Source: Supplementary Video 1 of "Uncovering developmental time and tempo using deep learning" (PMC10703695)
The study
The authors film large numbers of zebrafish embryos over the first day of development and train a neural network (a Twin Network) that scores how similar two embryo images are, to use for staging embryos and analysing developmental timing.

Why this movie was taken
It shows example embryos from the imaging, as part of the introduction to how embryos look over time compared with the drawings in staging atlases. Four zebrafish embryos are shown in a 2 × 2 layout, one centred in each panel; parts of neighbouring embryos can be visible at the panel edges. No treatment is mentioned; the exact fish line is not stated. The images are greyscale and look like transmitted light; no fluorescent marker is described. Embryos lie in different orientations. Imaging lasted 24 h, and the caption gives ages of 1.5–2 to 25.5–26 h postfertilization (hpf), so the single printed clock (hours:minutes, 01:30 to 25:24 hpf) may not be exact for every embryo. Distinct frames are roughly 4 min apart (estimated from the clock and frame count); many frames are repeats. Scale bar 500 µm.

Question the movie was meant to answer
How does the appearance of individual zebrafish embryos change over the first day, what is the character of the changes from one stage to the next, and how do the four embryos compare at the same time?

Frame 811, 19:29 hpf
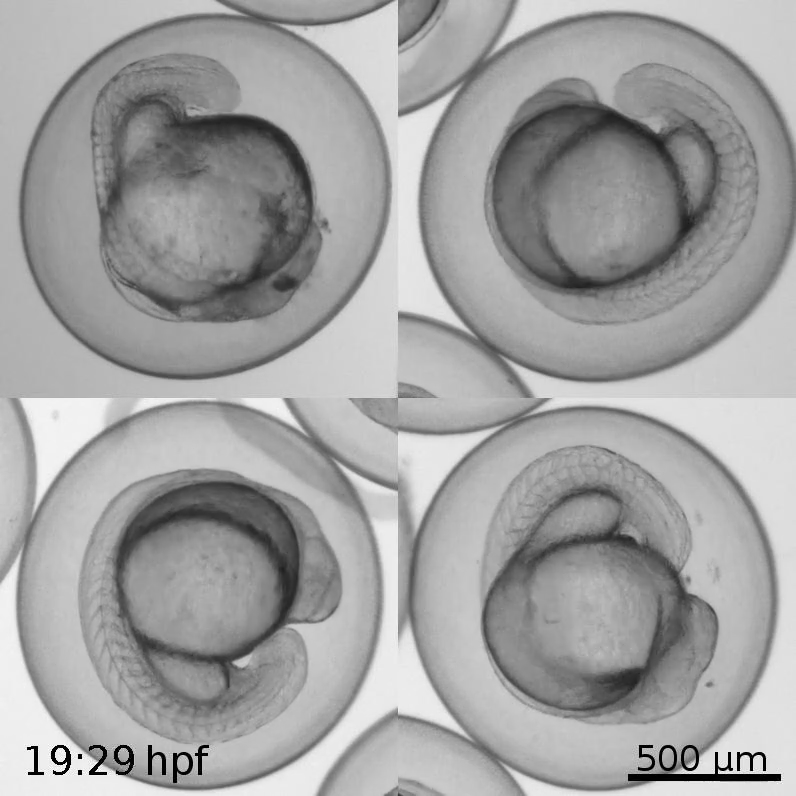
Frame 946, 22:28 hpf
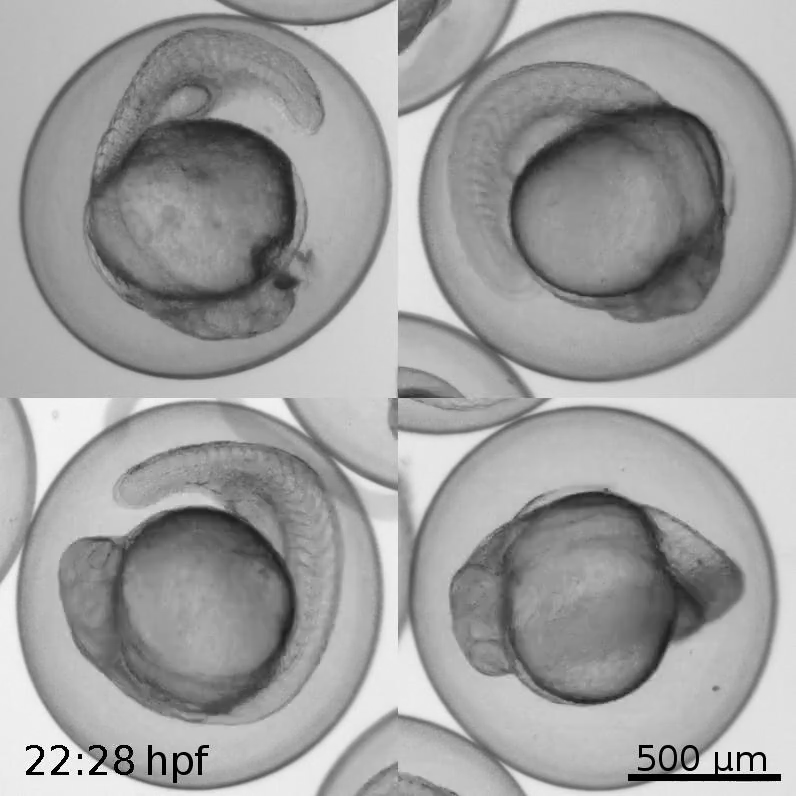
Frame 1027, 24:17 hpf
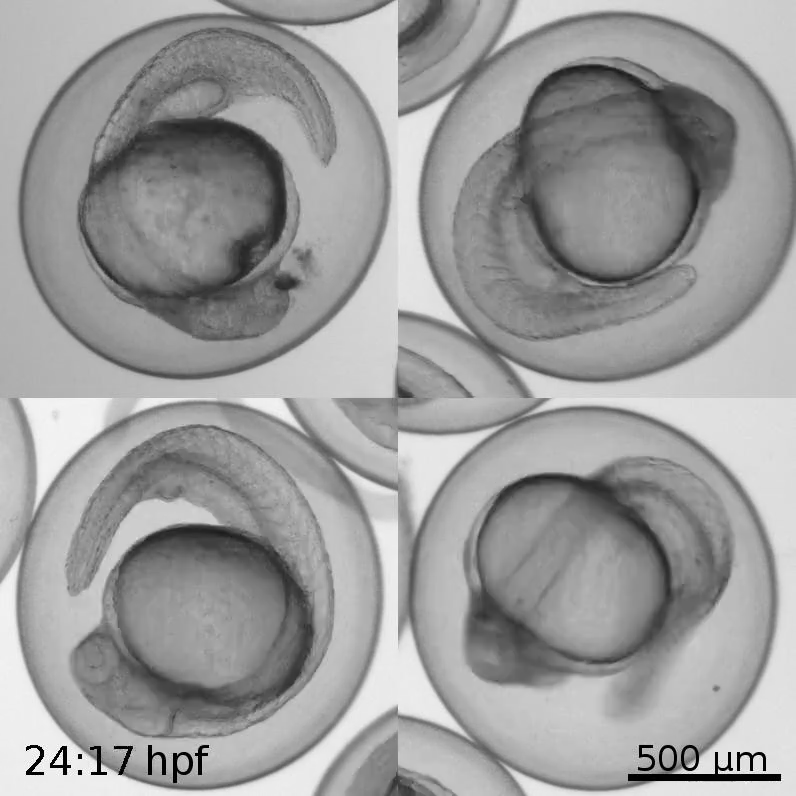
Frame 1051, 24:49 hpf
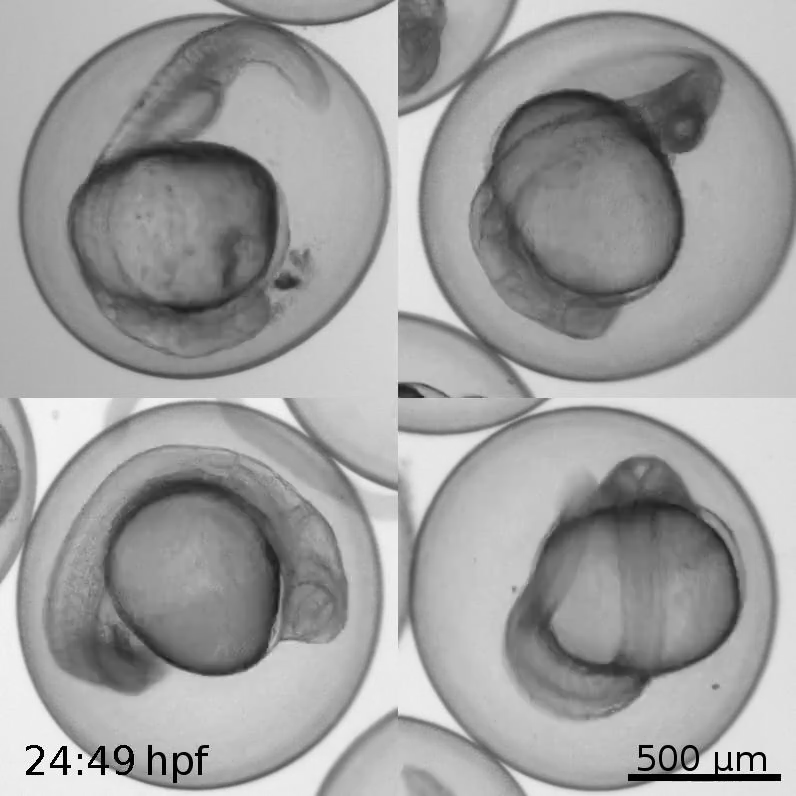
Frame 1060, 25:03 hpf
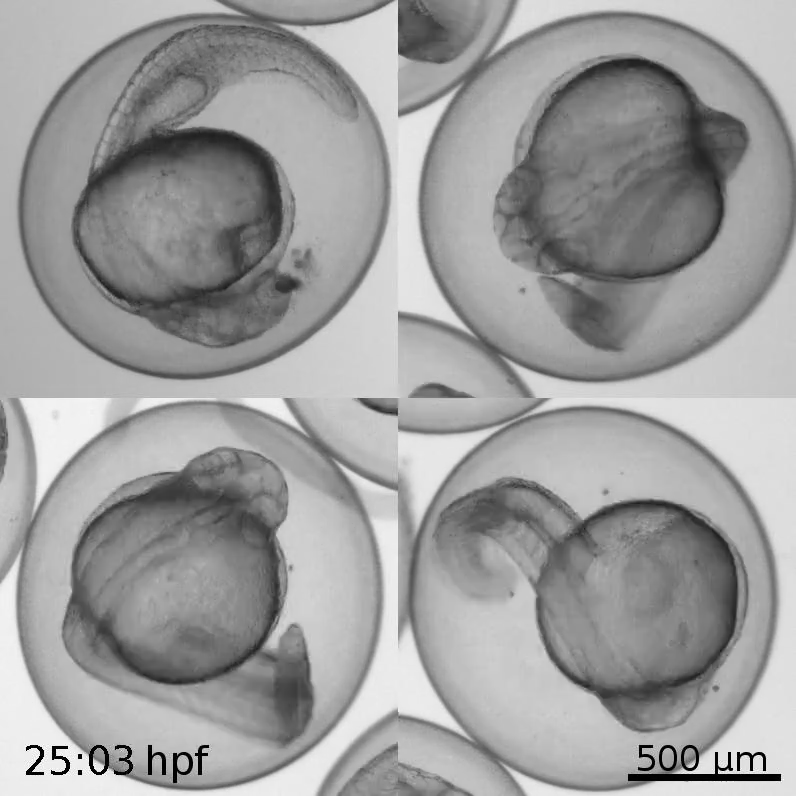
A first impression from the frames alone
Scattered opaque patches consolidate into one notch, as if the lesion contracts or seals. Seen: at 19:16-20:36 several dark patches lie on the yolk near the head. By 21:19 the yolk has a cleaner outline with a single dark notch beside the head, and a clump lies separately outside. The view then stays nearly constant, and the yolk does not obviously shrink by 25:24. Inference: the embryo may expel dying tissue and close the wound instead of dissociating. Wound contraction by an actomyosin purse string is known in embryonic epithelia, but it is not shown here. The rounded head outlines that persist at 24:17-25:24 fit partial recovery.

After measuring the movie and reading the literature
Sudden dark yolk notch is mainly a roll
In one fish embryo a damaged spot seemed to shrink suddenly into a single clean notch, but that sudden change came as the embryo turned; the spot was still visible hours later, although slow shrinking beforehand cannot be ruled out.

What could not be tested comes first: no 3D roll, matched-pose lesion outline, yolk control, or actin or death marker. The claim is therefore narrow: one sudden step in one embryo (1 of 1).

The lesion is real. Patches where head meets yolk are seen from about 17 h, and one dark notch by 21:19. The switch takes about 10 min, at 871-877. Trunk, tail, yolk texture, patch and attached tuft turn the same way, while the chorion stays within 0.2 px. Turn size is uncertain: 21 deg with the lesion in the match, 10-11 deg without. This fits the first reader's own refuting test, a roll.

The dark lump was not thrown out at the notch. It lies within 8 px of one place in 180 of 180 kept frames, 721-1079, and does not follow the turn. It was loose by about 20:50; earlier looseness is inferred.

The lesion persists. In 3 of 3 later frames chosen by eye, two blurred, it is a broad pale area with a dark border, roughly 150 x 160 um.

Several measurements leave room for slow compaction. Before the step, dark area falls 17% in a box with rim and 29% with rim and lump excluded, though its darkest core is flat. The darkest pixels about double from 741 to 869 in a box with rim. After the step the wide-box area dips another 15% to 1011, then recovers, while the rim-excluded count rises from 877 to 923. The edge looks smoother by 955-985. The head grows over this region and the patch moves toward the rim, so covering and foreshortening could give the earlier fall. Nothing here separates these. Yolk outline falls 7.7% without a control, so a small leak is not excluded.

No matching lesion appeared in sampled frames of 4 of 4 other movies; one embryo, in two of them, shed clumps and burst at about 10:18. The passages and figures read in the source paper do not show the lesion; it reports about 1% abnormal embryos and notes rotation. It is also the nearest known paper. Spontaneous yolk and head defects are known in controls, and Xenopus wounds close about 80% in 30 min.

Verdict: the sudden notch is mostly a change of view (about 85%). Mechanism, and any slow compaction, are untested. Low interest.

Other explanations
1) Active contraction or sealing causes the sudden notch, expelling tissue. For: patch narrows and darkens before the step; smoother edge by 955. Against: step coincides with the turn; the lump was already in place at 721, about 3 h earlier, and did not move in at the step (180 of 180 frames); rim-excluded area rises after the step; no marker. About 10%.
2) Slow compaction of the lesion over 781-869, alongside the turn. For: -17% wide box, -29% rim-excluded, darkest core flat; dark count rises. Against: the head bulges over this region, and the patch moves toward the rim, where it is foreshortened. About 30%.
3) Covering or foreshortening explains that slow fall. Same facts, opposite reading; not separated by any measurement here. About 60%.
4) Focus, drift or splice. Against: chorion within 0.2 px; sharpness 34.0 and 34.7 at 869 and 881; intermediate positions at 871-875. Under 2%.
5) Yolk leakage. Outline -7.7% with no control. Large sudden leak under 5%; a small leak cannot be excluded.

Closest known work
Nearest: PMC10703695 (source; opened by keyword). Same: untreated embryos going wrong, debris before failure, and rotation changing appearance. Differs: whole-embryo dissociation, not a local lesion. What is left: one embryo with a local lesion still present at 25:24.
PMC12568098 (opened by keyword): control larvae, malformations in 7.6% of survivors, yolk deformation 4.0%. Same: spontaneous yolk and head defects. Differs: no time course.
PMC3820245 (opened by keyword): Xenopus wounds close about 80% in 30 min by actomyosin cable. Same: the proposed process. Differs: imposed, marked wounds.
PMC5665469 (opened by keyword): damaged single cells extruded from zebrafish epithelium at about 6 hpf. Differs: scale and stage.
PMC10250202 (listing only, not opened): EmbryoNet phenotype classes.

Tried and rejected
A component track and templates failed because the box cut the lump and matches hit the search limit; replaced by a tighter template. Yolk outline before 877 rejected (jumps at 771). Polar match 751-811 rejected (r 0.18-0.39). Turn size not claimed, as estimates run from 10 to 21 deg. The rim-excluded count cannot be compared across the step because its box was enlarged from 875. My first draft said the lump was loose from about 17:30; reduced to loose by about 20:50. Fig. 1e does not show this embryo on enlargement. Frame-to-frame change is lower in embryo 1 than in embryos 2-4 for 881-1015 (median 5.35 against 16-25 grey levels); tether or weaker movement untested.

